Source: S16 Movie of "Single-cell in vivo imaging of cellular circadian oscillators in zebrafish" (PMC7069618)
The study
The authors made a zebrafish line in which the promoter of the clock gene nr1d1 drives a short-lived nuclear fluorescent protein (Venus-NLS-PEST, VNP), and followed single cells in living larvae by two-photon imaging to study how cellular circadian rhythms develop.

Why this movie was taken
To compare cell types within the pineal gland. It shows one Tg(nr1d1:VNP) x Tg(xops:nfsB-mCherry) larva (fish 6 of six), raised in 12 h light/12 h dark. VNP (nuclear) reports nr1d1 promoter activity; mCherry (cytoplasmic) marks rod-like cells. Display colours are not stated; presumably VNP green, mCherry red. Seven panels, left to right: 3.5, 4.0, 4.5, 5.0, 5.5, 6.0 and 6.5 days postfertilization (half days at dusk, whole days at dawn). The larva was anaesthetised for each session, imaged from dorsal, and free between sessions. Each panel is an image stack, so the 54 frames are probably successive depths, not time; tilted panel edges probably come from 3D alignment. Depth step and scale are not given.

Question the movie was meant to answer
How does reporter signal in pineal cells compare across ages and times of day, and between rod-like and other cells?

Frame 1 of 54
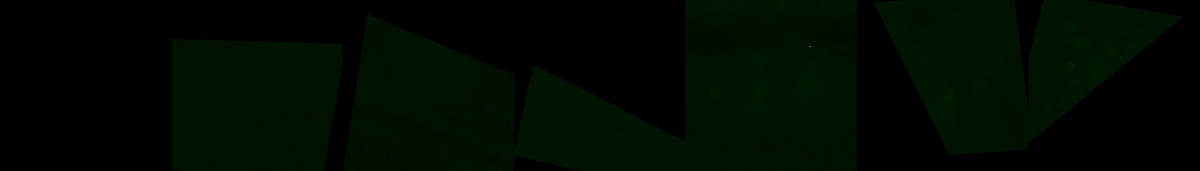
The larval zebrafish pineal is a small, light-sensitive gland at the top of the brain, containing rod-like and cone-like photoreceptor cells alongside other cell types. Its cells carry their own clocks: in the known vertebrate loop, Clock and Bmal proteins activate nr1d1, whose product represses bmal genes, and the delay through such feedback helps make a daily rhythm. The pineal clock also times melatonin synthesis, and light entrains it directly. Because the PEST tag makes VNP degrade quickly, nuclear brightness tracks recent nr1d1 promoter activity, although still with a lag. Sampling one larva at successive dusks and dawns asks whether a cell's signal alternates with time of day, rises as the cell matures, or both, and whether mCherry-marked rod-like cells differ from their neighbours.

At this first, superficial depth, tissue with weak VNP is evident only at later ages. Compact, nucleus-sized spots are clearest at 6.5 days, probably scattered cells of the skin or tissue over the brain. A single faint spot lies in diffuse haze at 5.5 days, and 6.0 days shows faint branching streaks rather than nuclei. From 4.0 to 5.0 days there is almost only background, and the 3.5-day volume has not yet started. No mCherry-filled cell is evident, so these nuclei cannot be assigned to rod-like cells or even firmly to the pineal. The volumes begin at different depths and cover only part of the field here, so this is not evidence of rhythm or maturation.

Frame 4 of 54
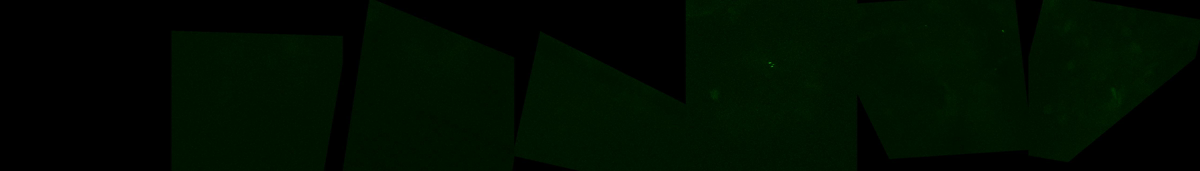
A few scattered cells beside or outside the main pineal cell mass probably have weakly active nr1d1 promoters, since small bright nuclei persist through these neighbouring planes. At 5.5 days a compact spot sharpens and then holds, as a single nucleus would when optical sections pass through it; a pair of much smaller, brighter grains appears apart from it. At 6.5 days several nuclei remain visible, joined by a brighter, irregular, elongated structure. VNP is targeted to nuclei, so that shape suggests touching or elongated nuclei, or autofluorescence from a skin or pigment cell.

Faint diffuse patches now appear at 4.0, 4.5 and probably 5.0 days, too blurred to assign to cells; they may be out-of-focus light from labelled tissue in nearby planes. The streaks at 6.0 days stay diffuse and still resolve into no nuclei. Compact spots are clearest at two dusk samples, but unequal tissue coverage prevents a rhythm claim, and no mCherry-marked rod-like cell is evident.

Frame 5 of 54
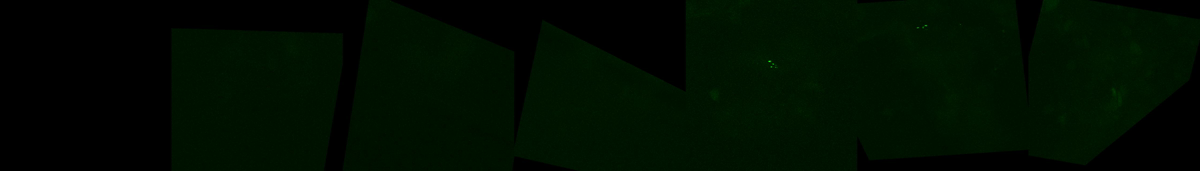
At 6.5 days, the irregular elongated structure now looks like two slender, closely apposed bodies. One shortens while its neighbour becomes clearer, as expected if the section passes through separate objects at slightly different depths. This favours two narrow nuclei with modest nr1d1 promoter activity, perhaps in flattened cells of the skin, meninges or a vessel wall over the brain. Autofluorescence remains possible, and their shape alone cannot identify the cell type.

At 5.5 and 6.0 days, the brightest signals are tight clusters of tiny grains, smaller than the nucleus-sized spots nearby. VNP should fill a nucleus more evenly, so these are probably autofluorescent or reflective granules, perhaps in pigment cells, rather than strongly active clock reporters. The round single nucleus at 5.5 days lies apart from the grains and holds its shape.

The younger samples show little change, and no mCherry-marked rod-like cell is evident, so the pineal comparison has yet to begin.

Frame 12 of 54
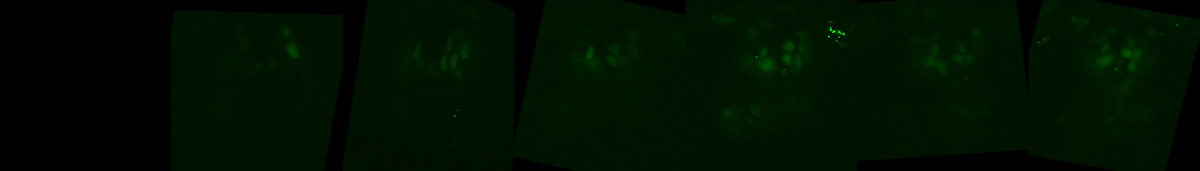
Between these depths, the section enters a group of cells with active nr1d1 promoters, probably the superficial pineal. From 4.0 to 6.5 days, blurred patches sharpen into rounded or oval nuclei, the expected localisation of VNP. At most ages they form a similar cluster, often in two groups, so this is probably the same tissue on successive days. Neighbouring nuclei differ in brightness: at 4.0 days one outshines the rest, suggesting unequal promoter output between cells.

The dusk samples at 5.5 and 6.5 days look somewhat brighter than dawn at 5.0 and 6.0, but depth matching is uncertain and 3.5 days still shows no tissue, so this is only a hint of a daily difference. Without visible mCherry, no nucleus can be assigned to a rod-like cell.

At 5.5 days a second granular patch expands into a disc of discrete dots, then narrows, supporting a granule-filled pigment cell. The elongated 6.5-day structure fades as the cluster sharpens, placing it at a different depth.

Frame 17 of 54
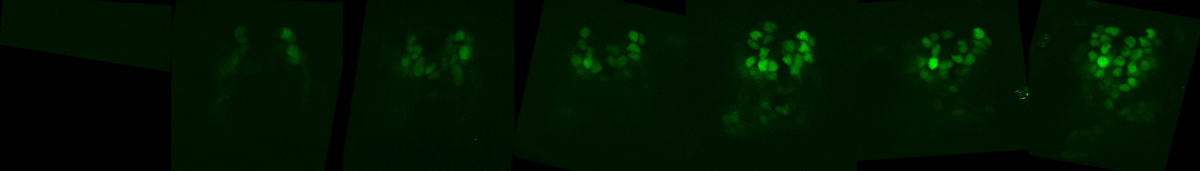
Pineal cells appear to express nr1d1 at markedly different levels within one gland, now that the section cuts into its main body. At 6.5 days a few blurred nuclei become a dense field of about thirty, and one far outshines its neighbours. A similarly placed nucleus stands out at 6.0 days, a dawn sample, so it may be the same cell with persistently strong promoter output or a different phase. Several 6.5-day nuclei have dark notches or centres, probably nucleoli or dense chromatin that exclude VNP.

At 4.0 days, labelled nuclei form two sparse flanking bands; at 4.5 and 5.0 days they outline a U, and from 5.5 days the groups look fuller. This fits more cells reaching detectable expression with age. Dusk at 5.5 days still outshines adjacent dawns, strengthening the hint of a daily rhythm. A fainter group beyond the main one at 5.5 days could be more of the pineal or neighbouring tissue.

At 3.5 days only unlabelled background enters, as that volume's edge sweeps in, and without visible mCherry, rod-like cells remain unidentified.

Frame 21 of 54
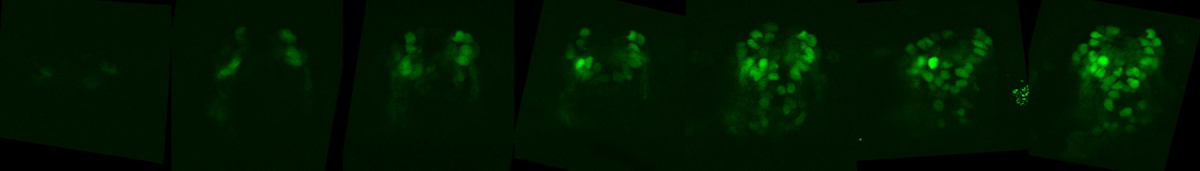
More of the pineal's nr1d1-expressing cells come into view from 5.5 to 6.5 days, as further nuclei extend from the main mass. At 5.5 days they reach the fainter group beyond it, so that group is probably pineal too. Strong cells also stand out on one flank: a rounded nucleus at 6.0 and 6.5 days, and a more lateral one that brightens at 5.0 days. They lie so close together that they may be neighbouring cells rather than one cell seen at each age. Their prominence at both dawn and dusk favours high promoter output that lasts through the day.

At 3.5 days, dusk, three or four dim, diffuse patches appear and hold steady through several planes. They are already as bright as they get when they enter, right at the edge of the imaged volume, so the superficial part of that gland is probably cut off. Their dimness beside the 4.0-day dawn sample therefore cannot by itself show that the youngest gland has little promoter activity. No mCherry is evident.

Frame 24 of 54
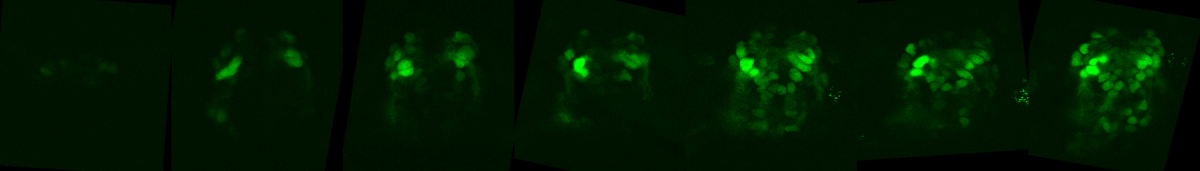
A few pineal cells on one flank drive nr1d1 far more strongly than their neighbours at this depth, and the sections now reach them at most ages. At 5.5 days a smaller, more central nucleus fades while a large lateral one and the nucleus touching it brighten. Most other nuclei change less, so this is a handover between cells at different depths. At 6.0 days the earlier bright nucleus likewise gives way to a more lateral, elongated one. The lateral cell may match the bright nuclei at 4.5 and 5.0 days, again favouring high output at both dusk and dawn, although this does not exclude a rhythm.

At 5.5 days elongated nuclei on the opposite flank point toward a dim centre. Fish pineal photoreceptors are known to line a lumen with their outer segments directed into it (salmon, PMC13243063), so this may be that arrangement. The 3.5-day patches stay dim through several planes, and no mCherry is evident.

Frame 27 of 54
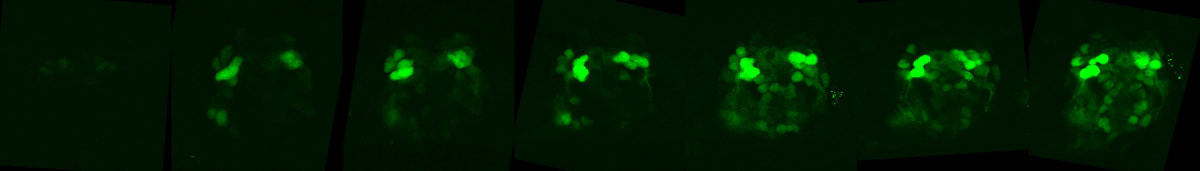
The pineal's strongest nr1d1 promoter activity now appears on both flanks, as sections reach the second group. At 5.0, 5.5 and 6.5 days, nuclei on the opposite flank brighten while many central ones hold or fade, leaving paired lateral groups that far outshine the middle. At 6.5 days one strong patch resolves into at least four touching nuclei, so the output belongs to a small group of cells. Their similar position at dawn and dusk suggests a cell type with high baseline expression, but the brightest nuclei are saturated from 5.0 days, which could hide a daily change.

Faint strands run from these groups at several ages, clearest at 5.0 and 6.5 days. Strongly expressing cells probably leak some VNP into their cytoplasm, revealing processes, perhaps axons. The zebrafish pineal contains mostly photoreceptors and projection neurons (PMC6372210), and neither strand nor nuclear shape shows which of these the strong cells are.

The 3.5-day patches remain dim, and no mCherry is evident.

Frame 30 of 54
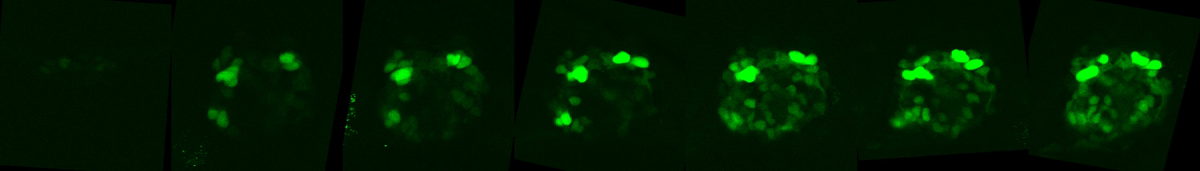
Most pineal cells now look as if they vary their nr1d1 promoter activity with time of day, while a few flank cells stay strong throughout. Many moderate nuclei sharpen around the gland at 5.5 and 6.5 days, both dusks. In this plane their summed signal at the 6.0-day dawn is about two-thirds of that at 5.5 and half of that at 6.5, and at the 5.0-day dawn it is only about a fifth of the 5.5-day value. The 4.5-day dusk outline is at least as full as the older 5.0-day one. Steady maturation would not make older dawns as weak as, or weaker than, younger dusks. A daily rhythm on a rising baseline is therefore probable, and because the same strong cells recur in nearly the same place and plane from 4.0 days onward, depth mismatch alone is an unlikely cause.

At 6.0 days one flank nucleus dims as touching ones fill in beside it, and the opposite pair brightens to saturation, as deeper cells come into focus. A third strong group, on one side farther along the gland, sharpens at several ages. The ring around a dim centre supports a lumen, but weakly expressing cells could fill that space. No mCherry is evident.

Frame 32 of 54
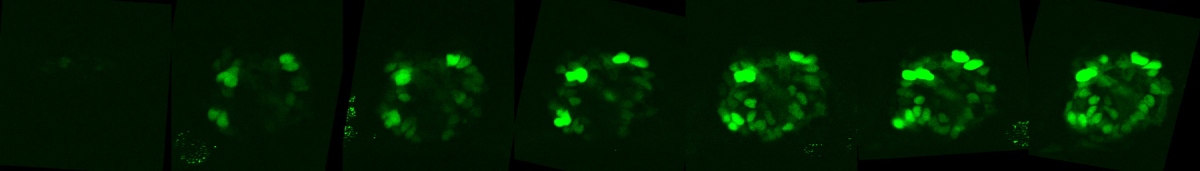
The third strong group, on one flank farther along the gland, resolves into several pineal cells with high nr1d1 promoter output. At 5.5 days its blurred patch sharpens into at least three touching nuclei, while the large flank patch beyond it becomes two-lobed, probably two cells. The group also brightens at 5.0 and 6.0 days, so these cells are strong at dawn too.

Moderate nuclei form a clearer ring at 4.5 days, while they stay sparse at 4.0 and 5.0 days, the dawns on either side. At 6.0 days such nuclei are more plentiful than at 5.0, but their summed signal is still only about three-quarters of the 5.5-day dusk value and under two-thirds of the 6.5-day one. Both dawns therefore fall below their neighbouring dusks, which supports a daily rhythm in the ordinary cells on a rising baseline.

A faint haze extends inward from the bright flank cells at 5.5 and 6.0 days, perhaps VNP in their processes, so the dim centre is not simply empty lumen. The 3.5-day patches remain dim, and no mCherry is evident.

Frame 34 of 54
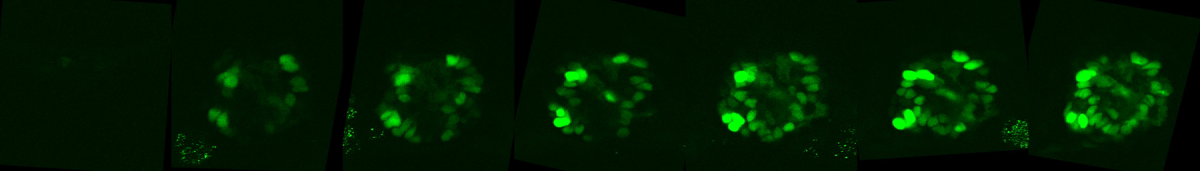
The pineal's centre now holds an elongated body with rising VNP signal, so it is not simply an empty lumen. At 6.5 days the inward haze beside the saturated flank nucleus becomes a tapering band that ends in a brightening swelling. A similar central body sharpens at 6.0 days and, more compactly, at 5.0 days, so it recurs at dawn and dusk. Two readings remain open. The swelling may be the edge of a separate central cell with its own nucleus, the band being its cytoplasm; or the band may be a flank cell's process made visible by VNP that has escaped the nucleus, as with a photoreceptor's apical end directed into the lumen. The rising brightness at the end away from the flank fits a separate nucleus better.

The third strong group brightens again from 5.5 to 6.5 days while the opposite flank pair dims, placing them at different depths. Moderate nuclei around the ring become clearer at 5.0 days but remain sparser than at 5.5, so the probable daily rhythm stands. The 3.5-day patches stay dim, and no mCherry is evident.

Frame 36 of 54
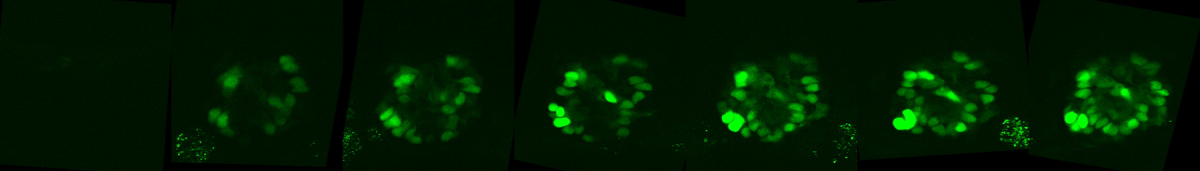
The pineal's centre probably contains a cell with strong nr1d1 promoter activity. At 5.0 days the central body brightens into a compact, nucleus-sized oval that matches the flank nuclei, and at 6.0 and 6.5 days a bright core emerges. VNP leaking into a process should be dimmer than its source nucleus, so a separate central nucleus is now the better reading than a process from a flank cell. The dimmer tail at 6.0 days may be that cell's cytoplasm, or a second cell beside it.

The core stays fainter at 5.5 days, although it is bright at the dawns on either side. Because it is also bright at 6.5 days, another dusk, a small depth mismatch is a likelier explanation than an opposite rhythm.

At 6.0 days a blurred patch resolves into two moderate nuclei while the far-flank pair dims, as expected with deeper sectioning. The 3.5-day patches are fading, and no mCherry is evident.

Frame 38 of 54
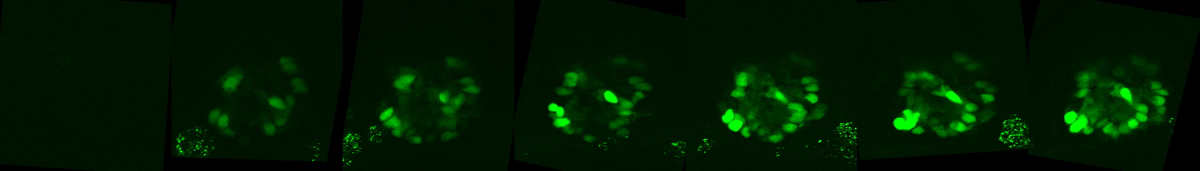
A centrally placed pineal cell with strong nr1d1 promoter activity now shows both its nucleus and probably its cytoplasm. At 6.0 days the bright core sharpens into a saturated spindle, while the dimmer tail stays distinct and forks toward one flank. A VNP-filled nucleus with some reporter leaking into the cell body would look like this, which supports a separate central nucleus, although the tail could still include a second cell. The core is also saturated at 5.0 and 6.5 days, and at 5.5 it gains about half again in brightness, so the same cell is probably coming into focus there a little deeper.

The saturated flank pair at 6.0 days gains a small inward lobe with haze beyond it, either another nucleus or the base of a process. A faint strand also leaves a bright rim nucleus and runs outward, perhaps a basal process or axon.

Far-rim nuclei dim as sectioning deepens, and granular patches, probably pigment cells, enlarge beside the gland at several ages. At 3.5 days even the faint patches have almost gone, although tissue still fills their place, so the section has passed below them. No mCherry is evident.

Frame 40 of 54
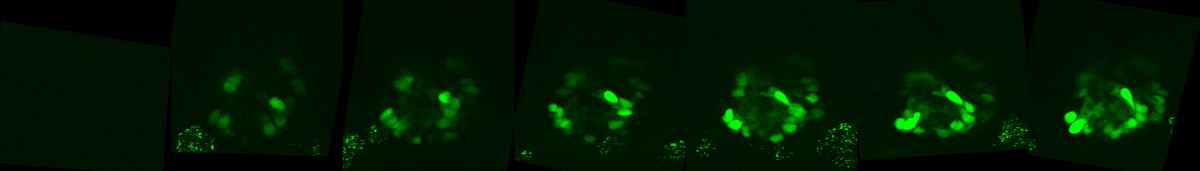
The central pineal cell drives nr1d1 strongly at 5.5 days too, so its earlier faintness there was section depth, as frame 36 suspected, not an opposite rhythm. Its core brightens steadily over these planes into a saturated spindle, like the 5.0-, 6.0- and 6.5-day cores. A compact nucleus in a similar place brightens at 4.5 days, and one at 4.0 days does so more weakly. If these are the same cell, its output is high at both dusk and dawn and may have risen since 4.0 days, but saturation could hide a rhythm later on.

At 5.5 days the spindle tapers to a point at the flank nuclei, while a dimmer body at its other end sends out a fine strand. This looks like one elongated, bipolar cell with VNP leaking into its cytoplasm, perhaps a photoreceptor or a neuron; shape cannot decide.

Rim nuclei farther along the gland dim as the section leaves them. The 3.5-day panel shows no labelled cells, and no mCherry is evident.

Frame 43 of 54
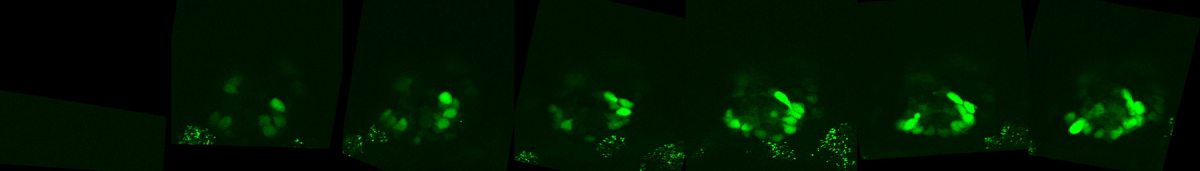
Pineal cells inside the ring seem to drive nr1d1 at modest levels, most at dusk, so the dim centre is at least partly occupied by cells rather than only lumen. At 5.5 and especially 6.5 days, faint nucleus-sized patches fill it. It is nearly dark at 5.0 days, but at 6.0 days, also a dawn, it is only a little dimmer than at 5.5 and about half as bright as at 6.5. That fits the probable daily rhythm on a baseline rising with age, although here the contrast is modest.

The strong flank cells beside the central spindle remain prominent at dawn and dusk. At 5.0 and 6.5 days the spindle dims as touching flank nuclei brighten, showing that these are separate cells at slightly different depths. The opposite flank loses nuclei at most ages as the section leaves them.

At 3.5 days the imaged volume is running out, so its darkness here says nothing about promoter activity. No mCherry is evident.

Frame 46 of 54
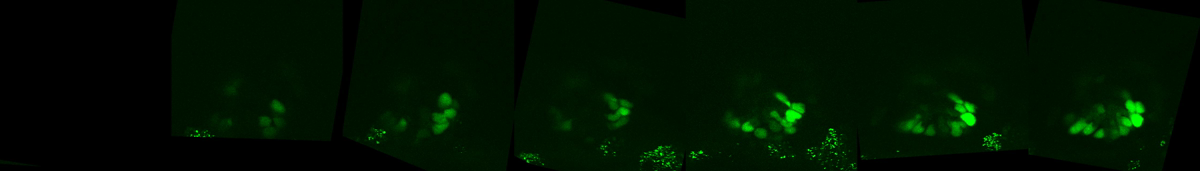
Pineal cells along the rim now look like a curved row of elongated nuclei pointing toward the gland's centre, clearest at 6.0 and 6.5 days. The saturated far-flank nuclei there give way to several moderate, partly separated ones. This supports the photoreceptor-like arrangement around a lumen suggested in frame 24, although supporting cells could line up the same way. The rim row is brighter at 5.5 and 6.5 days, both dusks, than at 6.0, and is almost missing at 5.0, again consistent with a daily rhythm in moderate cells.

The central spindle shrinks at 5.5 to 6.5 days while a large rounded flank nucleus brightens beside it, most plainly at 6.0 days, so strong nr1d1 promoter output extends deeper in that flank. At 4.0 and 5.0 days the corresponding groups dim as the section leaves them.

The 3.5-day volume has ended. No mCherry has appeared even where whole cells have been sectioned, so the marker is most likely not displayed here, and its absence does not mean that rod-like cells are missing from these sections.

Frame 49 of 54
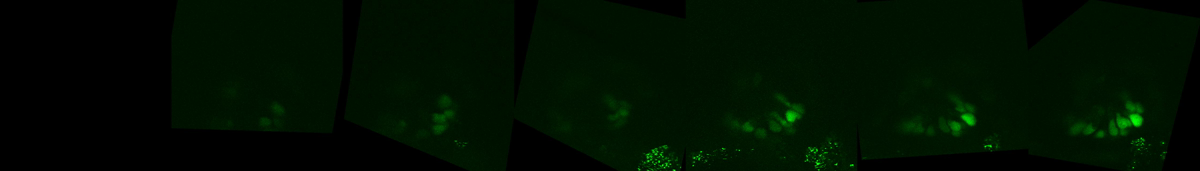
The section is probably leaving the deep side of the pineal, where a few flank cells still show the strongest nr1d1 promoter output. VNP nuclei fade almost in place at all six ages while granules in the probable pigment cells stay bright, so this is depth rather than a change in the clock or a general loss of signal. At 5.5 days the saturated flank patch dims enough to show one bright lobe beside a dimmer one, probably two touching nuclei with unequal output, and a moderate rounded nucleus holds nearby as its neighbours fade.

Also at 5.5 days, a second inward swelling narrows to join a brighter body at the flank, alongside the fading spindle. Its gradient fits VNP leaking from a nucleus into an apical process, as a photoreceptor might show, though two overlapping nuclei remain possible.

At 6.5 days the rim keeps separate, inward-pointing nuclei, while 5.0 days nearly empties; unequal depth weakens any rhythm reading. No mCherry is evident.

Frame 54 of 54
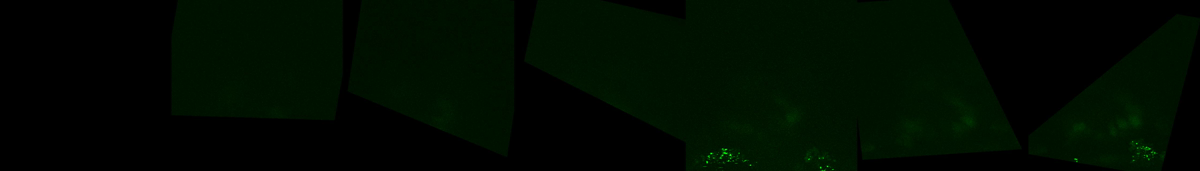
The section passes out of the deep side of the pineal, and no further cells with active nr1d1 promoters come into focus beneath it. At 6.5 days the rim nuclei blur and dim together without moving. The strongest flank nucleus, which had far outshone its neighbours, ends barely brighter than a moderate one on the opposite side, which probably lies slightly deeper. Final brightness therefore reflects depth more than promoter output. At 4.0 to 5.0 days almost no VNP remains. Granules stay sharp at 5.5 and 6.5 days, confirming that focus and detection still work; at 5.0 days they vanish as the volume's edge cuts past them.

Across the stack, pineal cells differ strongly in nr1d1 output. Moderate cells are brighter at dusk on a baseline that rises with age: summed through the gland, their signal is about a fifth lower at 5.0 days than at 4.5, and a third lower at 6.0 than at 5.5. A few flank and central cells are strong at dawn and dusk and show no such dip, though from 5.0 days they are saturated. Because no mCherry is displayed, these sections cannot show whether rod-like cells differ.

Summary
Clock feedback in each pineal cell turns nr1d1 on and off daily, and short-lived VNP reports recent promoter activity with a lag. The movie steps through depth, so time appears only as the seven ages compared across panels. From 4.0 days onward the volumes line up well, with the same strong cells in the same places: a group on each flank, a third group farther along and a central spindle. These cells brighten from 4.0 days and are saturated by 5.0. The more numerous moderate cells behave differently. Summed through the gland, their signal rises at 4.5 days, falls by about a fifth at 5.0, climbs about fourfold at 5.5, falls by a third at 6.0 and is highest at 6.5. They therefore have a probable daily rhythm, higher at dusk than at dawn, on a baseline that rises with age. The 3.5-day panel shows only faint patches, but they are cut by the edge of a poorly aligned volume and cannot be compared. Deeper sections show elongated cells pointing toward the gland's centre, an arrangement that would suit photoreceptors around a lumen. Nuclei fading at either end of the stack reflect depth, not clock changes.

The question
The movie answers this partly. Reporter signal rises with age from 4.0 days, and moderate cells are brighter at dusk: in frames 30 and 32 the 6.0-day dawn reaches only two-thirds to three-quarters of the younger 5.5-day dusk, and 5.0 days stays at or below 4.5. Maturation alone cannot give those reversals. Two other larvae of this line show the same dips at 5.0 and 6.0 days, whereas one larva raised in constant darkness rises with no dip, so the light-dark cycle probably drives or synchronises the rhythm. Strong cells are bright at both times (frames 32 and 40), although saturation could hide their rhythm. Twelve-hour sampling cannot place the peak. Rod-like and other cells cannot be compared at all, because the movie displays VNP only and no mCherry, so neither bright nor moderate nuclei can be assigned.

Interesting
1. Strong cells recur in a similar pattern from 4.0 days onward (frames 32 and 40). They may be a distinct cell type with a high baseline. I am fairly confident of the pattern, but not of the identity. Test with rod, cone and projection-neuron markers, tracking single cells at non-saturating exposure.

2. Across the night from 4.5 to 5.0 days the strong cells brighten while moderate cells dim (frame 36). The strong cells may mature on top of a weak rhythm, or peak at a different time of day. Confidence is moderate, since they saturate afterwards and this is one fish. Test with imaging every two hours across two days at low exposure, in light-dark cycles and in constant darkness. An abrupt start of expression between 3.5 and 4.0 days is not shown: two other larvae already have a fully outlined gland at 3.5 days.

3. Dim bodies and strands extend from bright central and flank cells (frames 38 and 40). They could be VNP in processes, showing bipolar photoreceptors or neurons. Confidence is low to moderate, because overlapping nuclei could look similar. Test with a membrane label in sparse cells and a separate nuclear marker.

